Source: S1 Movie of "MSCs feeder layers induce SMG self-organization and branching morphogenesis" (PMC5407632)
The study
The authors ask whether mesenchymal stem cells (MSCs) from mouse bone marrow can stand in for the native mesenchyme of the embryonic mouse submandibular salivary gland. They culture salivary epithelium on MSC layers in 2D, or mix dissociated epithelial cells with MSCs in 3D.

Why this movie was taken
It follows one mixed aggregate over time, for measurements of its projected area and circularity. Epithelial cells from E13 ICR mouse glands and MSCs from 8-week-old BALB/c mice were mixed, pelleted and placed in a drop of growth factor reduced Matrigel diluted 1:1 with medium, at 37°C. The exact cell number, cell ratio and any added growth factors are not stated for this movie. It is a single-panel, greyscale transmitted-light view (10x objective) with no fluorescent marker, so the two cell types are not told apart by colour. The methods give one image every 15 min for 72 h; the file has 263 frames and no printed clock, so the exact span is unsure. Scale bar 100 µm.

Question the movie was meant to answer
How, if at all, do the size, outline and organisation of a mixed epithelial cell/MSC aggregate change over time in culture?

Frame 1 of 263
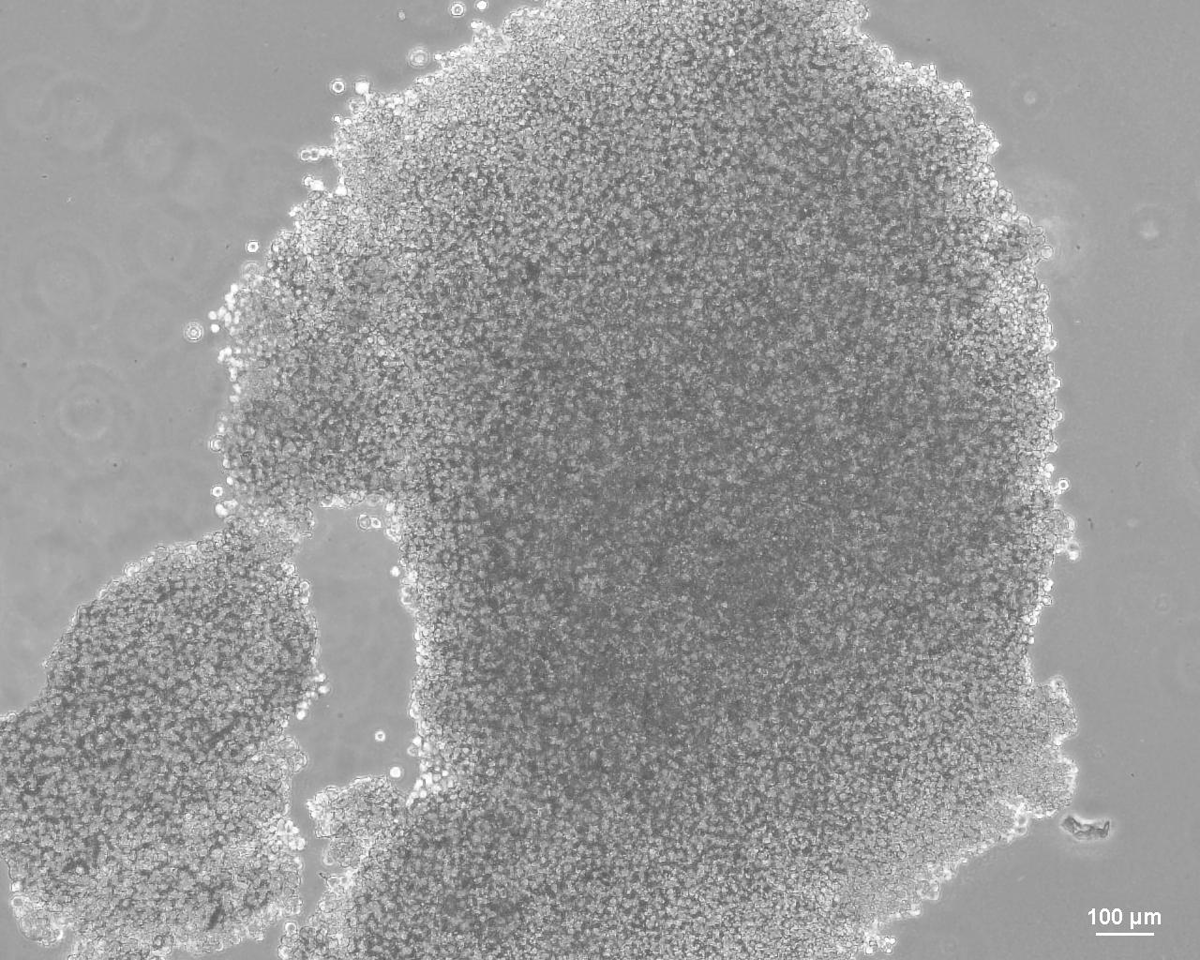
This aggregate is a mixture of two cell populations that must rebuild a tissue from single cells. The embryonic salivary epithelial cells normally bind each other through E-cadherin and form buds against a basement membrane, while the gland's mesenchyme supplies growth factors such as FGFs, along with matrix and mechanical support. Here bone marrow MSCs take the mesenchyme's place, and the laminin-rich Matrigel offers a basement-membrane-like surrounding. The experiment asks whether the mixture can pull itself together and organise. Cadherin adhesion and actomyosin contraction would tend to compact and round it, and differences in adhesion or cortical tension could sort the two cell types apart.

For now the cells are crowded together but show little sign of tissue organisation. Most are still separately resolvable, rounded grains about 10 µm across, as expected soon after dissociation, and no buds, lumens or smooth epithelial borders are visible. The mass is over a millimetre wide and runs out of the field, so its full area cannot be judged here. Its ragged margin sheds loose round cells, and a side lobe joins it by a narrow neck beside a cell-free gap, probably a shape left by pelleting and transfer. The darker centre is probably where cells lie deepest. Epithelial cells and MSCs cannot be told apart.

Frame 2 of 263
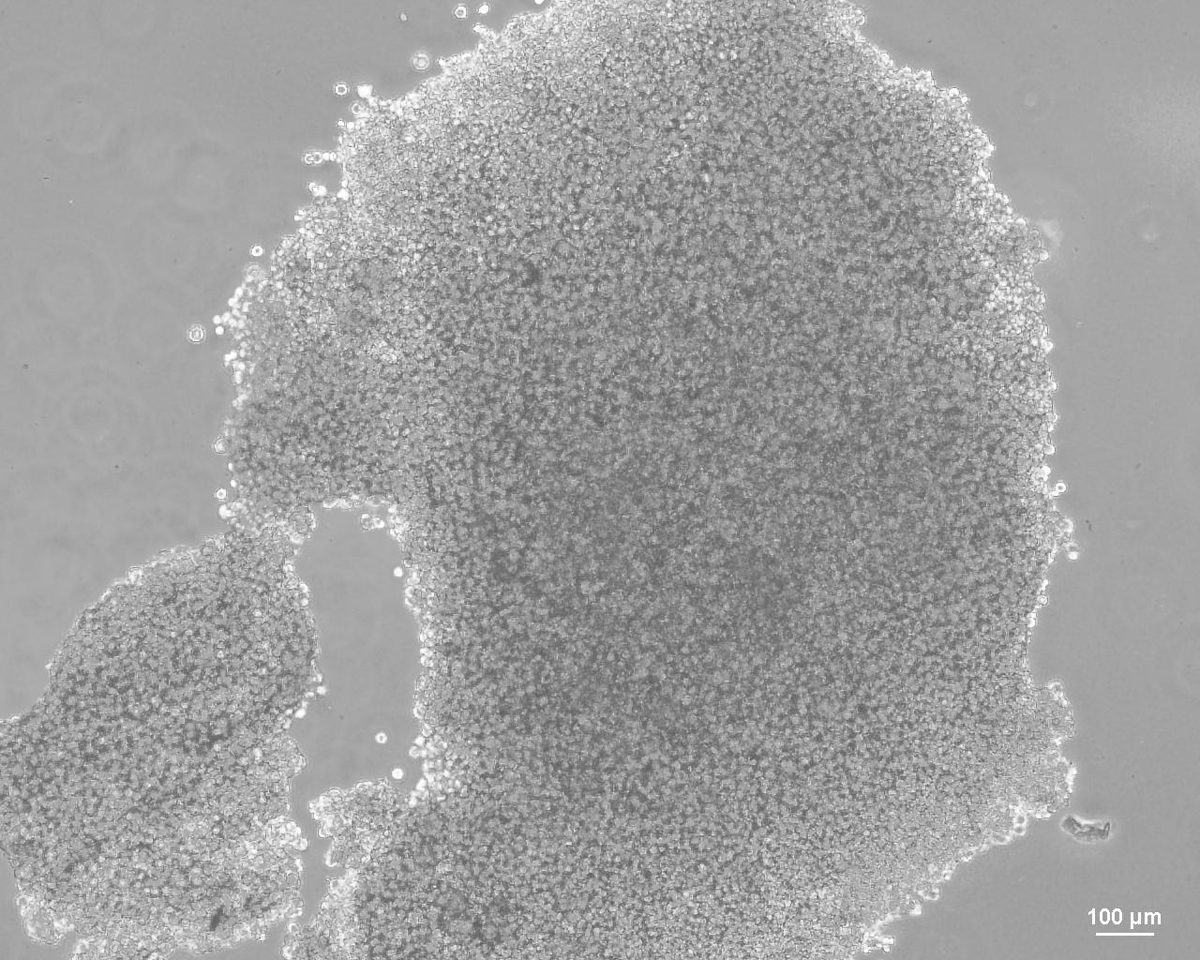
The aggregate has probably begun to compact. In this single interval (nominally 15 min), the main mass draws in by only about half a cell diameter. Its left and right margins both shift inward, and it pulls back slightly from the cell-free gap. Loose cells on opposite sides move with it while the debris fragment outside stays put, so a simple stage shift does not explain the motion. The change is small and needs later frames to confirm it.

Cells in contact are probably forming early cadherin adhesions and pulling on one another through cortical actomyosin, since growth or division could not shrink the mass this quickly. Settling in the soft gel could add to it. The interior looks slightly coarser, as if neighbouring cells were starting to clump, but a focus change could do the same. Individual cells remain visible, the side lobe is still attached, and there is no sign of sorting or epithelial structure.

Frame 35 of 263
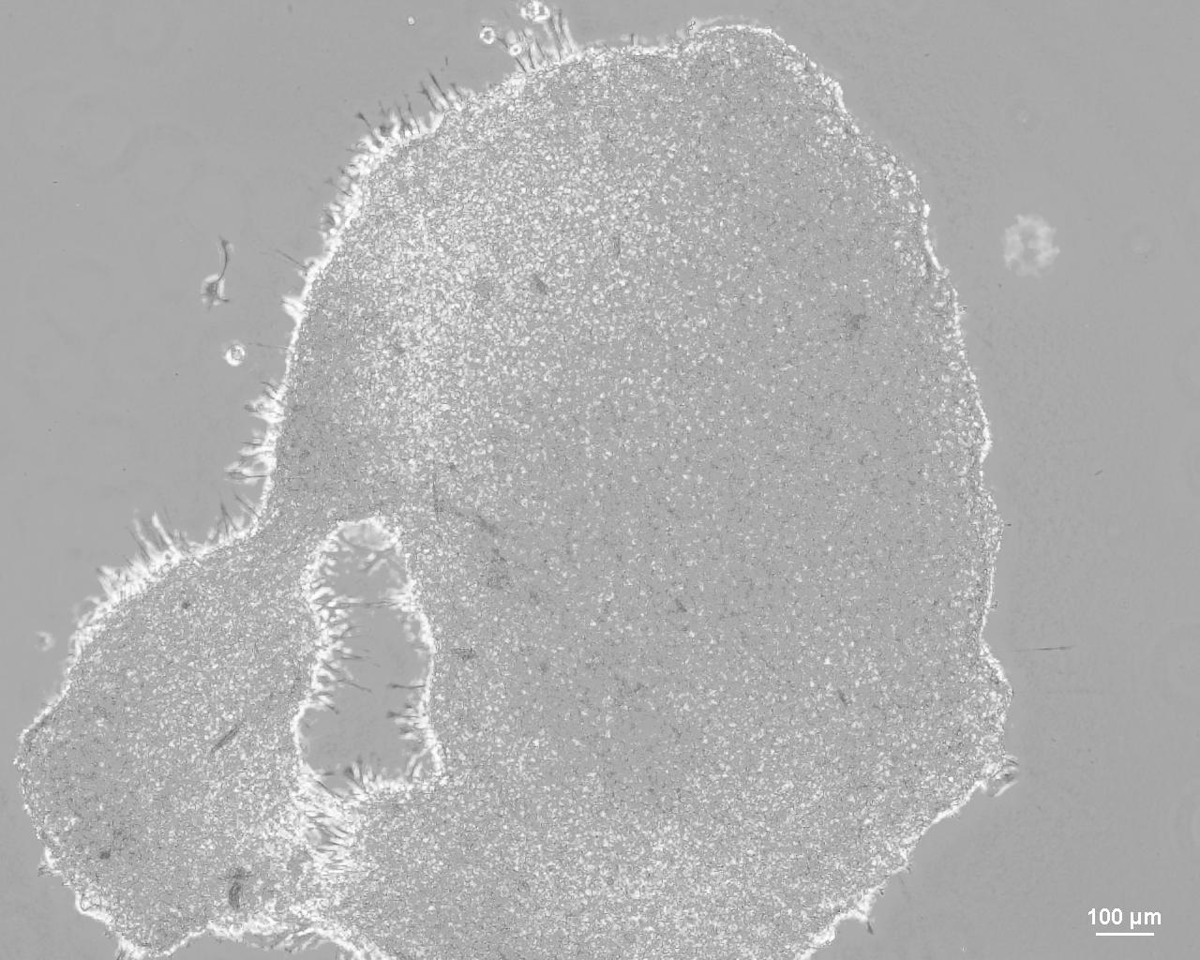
The aggregate has become a cohesive, contracting tissue, which confirms the compaction suspected earlier. Over about 8 h nominally, the dark gaps between rounded cells close, last in the centre of the main mass, and a smoother, continuous border replaces the ragged edge. Packing is not yet even, because bright, still-rounded cell texture persists, most strongly in the upper-left of the main mass. Much of the inward movement follows this sealing, bringing the top of the mass into view. Cadherin junctions probably now link the cells so that actomyosin tension acts across the whole mass.

The side lobe fuses with the main mass at a second point, turning the open gap into an enclosed hole.

Marginal cells also extend spindle-like processes into the gel and hole. They persist mainly on the left flank, while much of the right edge smooths. A nearby debris fragment stays still until protrusions reach it, then moves inward with the margin, suggesting that they pull on their surroundings. Their shape suggests MSCs, but cell identity is unproven. No buds or clear cell sorting are visible.

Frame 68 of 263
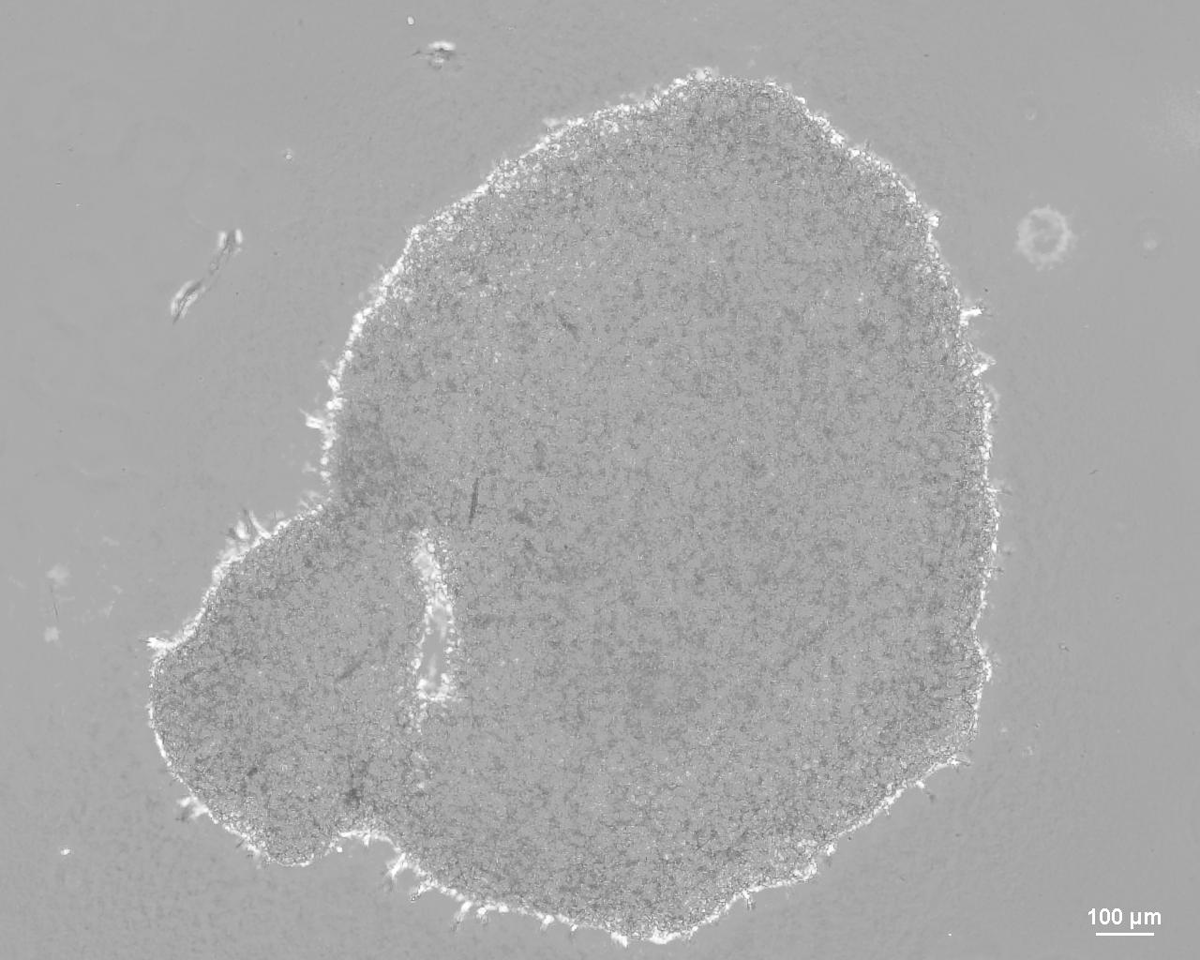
The aggregate keeps contracting, but the pull is slowing and uneven. The side lobe's outer edge is drawn in by over 200 µm, more than half of it in the first 1.5 h (nominal), and the apex by about 85 µm, while the right margin barely moves. Shared tension probably pulls the lobe toward a larger or better-anchored mass, with packing resistance slowing it later.

Spindle-like cells bridge the upper hole early, then its walls close in to a narrow slit. Cell traction and tissue compression could both contribute. The lower seam becomes more continuous, but a notch between the lobes remains.

Many left-flank processes shorten or join the margin; one reaches a loose round cell, which is then drawn to the edge and disappears there, probably incorporated. A separate spindle cell draws up into a compact body and within about an hour becomes two linked bodies that move apart, as expected of a division.

The bright rounded-cell texture of the upper-left mass fades, and the interior darkens, which suggests tighter packing or greater thickness. No buds or resolvable sorting are visible.

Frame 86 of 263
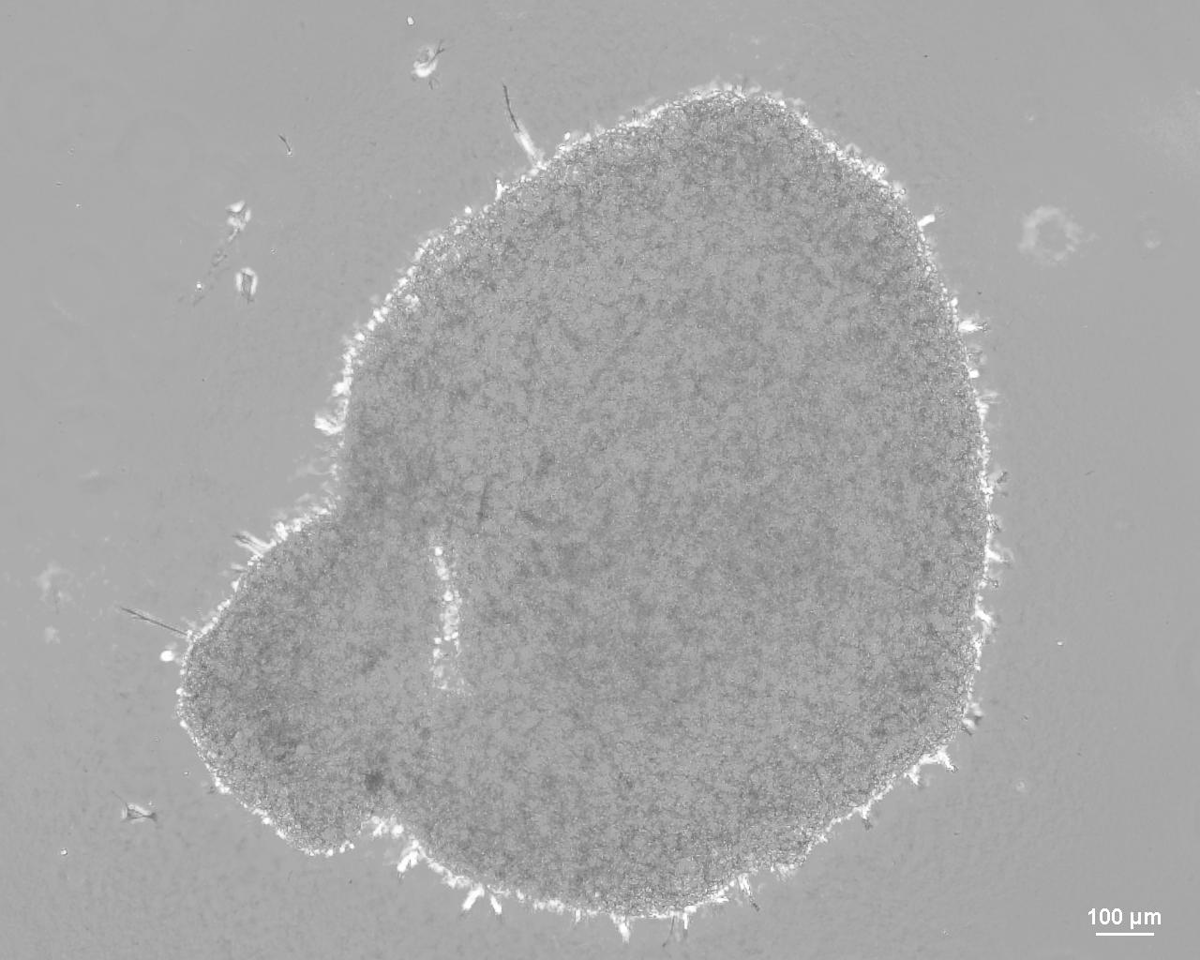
The aggregate is still compacting, but more slowly, while some of its marginal cells begin to move outward. Over about 4.5 h (nominal) the lobe's outer edge retracts about 50 µm and the lower margin about 35 µm, while the other margins move less. The open gel space in the hole disappears midway, leaving a narrow strip of rounded cells, and the seam below fades. Contraction probably presses the walls together until cells fill the gap and adhere. The outer notch persists.

Two marginal cells, on the upper-left flank and lobe tip, extend thin processes more than 100 µm into the gel, and shorter ones reappear along the right edge. Another cell apparently detaches from the lobe and moves away. This looks mesenchymal, suggesting MSC traction and migration through matrix, but identity remains unproven.

The separate linked bodies meet and part again. The farther one crawls along the strand between them to its partner, leaving a visible trail in the gel, and the two touch before one moves off toward the aggregate. Two bodies stay distinguishable throughout, so this is contact between cells rather than a new division. No buds are visible, and the darker patches in the lobe could simply reflect thickening.

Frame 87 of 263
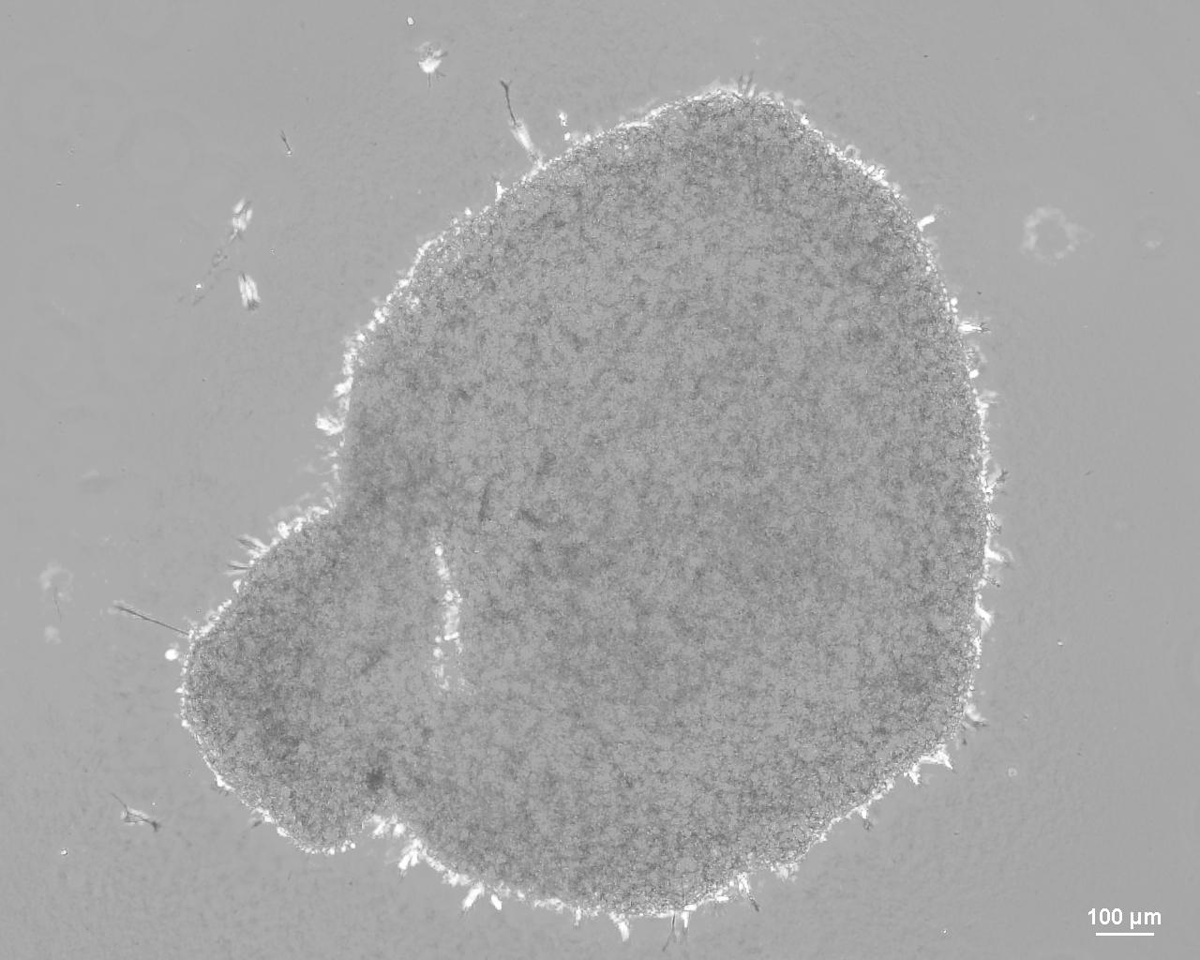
The aggregate changes little over this single interval (nominally 15 min), but what it does fits continuing compaction. The lobe's outer edge draws in by about 3 µm, which matches its average pace over the previous hours, and the other margins hold to within a few micrometres, so one step cannot show whether contraction is slowing. The strip of rounded cells along the old hole looks slightly thinner and more broken at its lower end, so the walls are probably still knitting together. The outer notch persists.

Individual cells are visibly more active than the mass. The long process at the lobe tip reaches slightly farther out, and the isolated cell beyond the lobe extends a thin process. The separate cell near the upper-left flank draws in its processes and looks more compact, while one of the two bodies that have just parted becomes more elongated, as expected if it is polarising to crawl away. This suggests continuing extension and retraction against the matrix. Extra fine spikes along the margin and the stronger interior mottling could reflect a small focus shift, so they do not show new outgrowth or cell sorting.

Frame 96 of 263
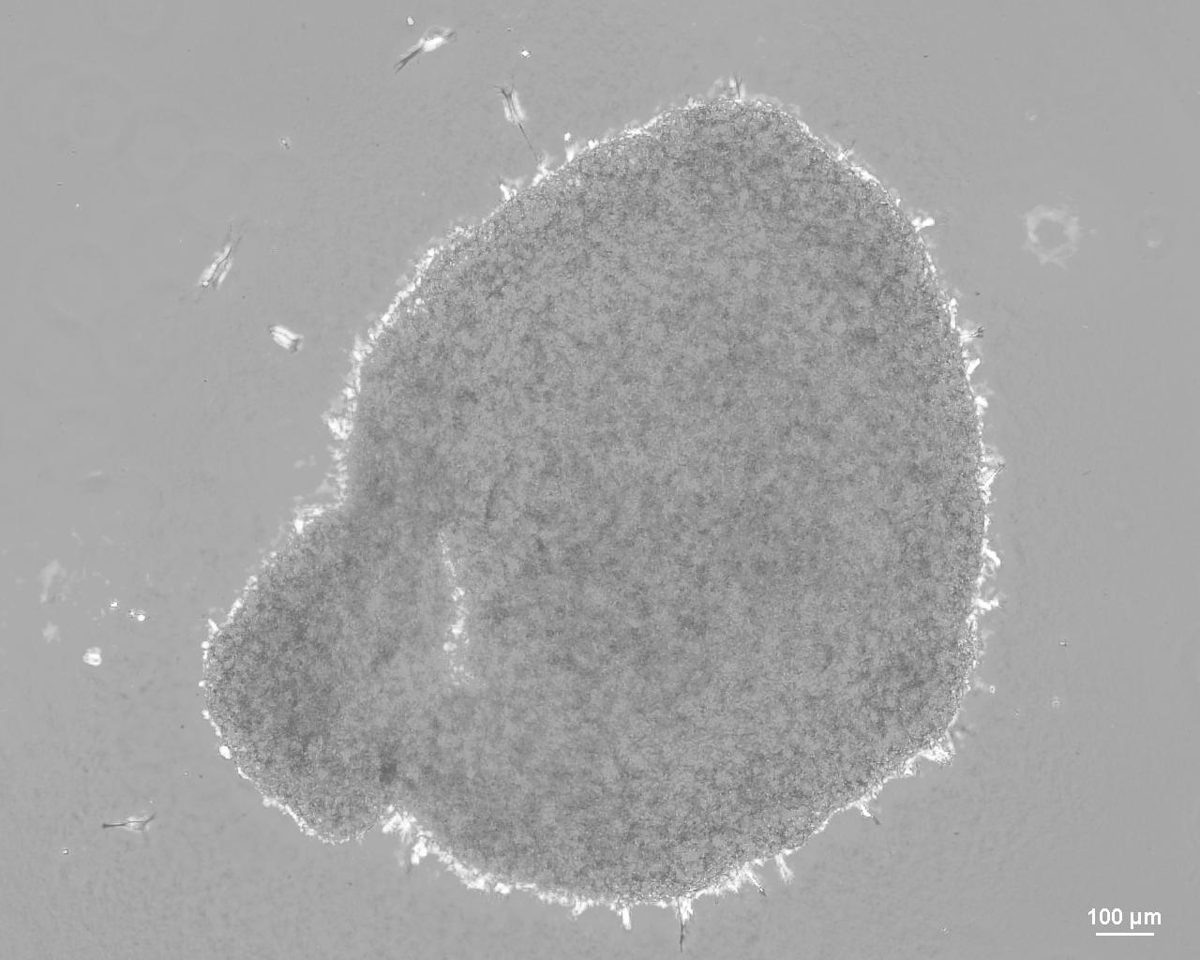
The aggregate is still contracting steadily. Over about 2.25 h (nominal) the lobe's outer edge retracts about 35 µm and the lower margin about 20 µm, while the right edge barely moves. The strip of rounded cells along the old hole thins and dims, which suggests its walls are still adhering. Both outer notches persist.

As the mass draws in, some cells leave it. The cell on the upper-left flank moves its body off the margin behind a forked front, trailing a thin process, as in mesenchymal migration. At the lobe tip, a round cell beside the margin jumps more than 50 µm outward within one interval, then drifts to over 150 µm from the edge. That first jump is fast for crawling, so tension or recoil in the gel may have helped.

The long process nearby stretches to about 250 µm from the margin, then breaks from it in one interval. The freed cell becomes beaded and shrinks to two small bright bodies, so its tether probably snapped or was released, and the fragmentation looks more like cell death than migration.

The two separated bodies move farther apart, one elongating and the other becoming compact near the aggregate. No buds are visible.

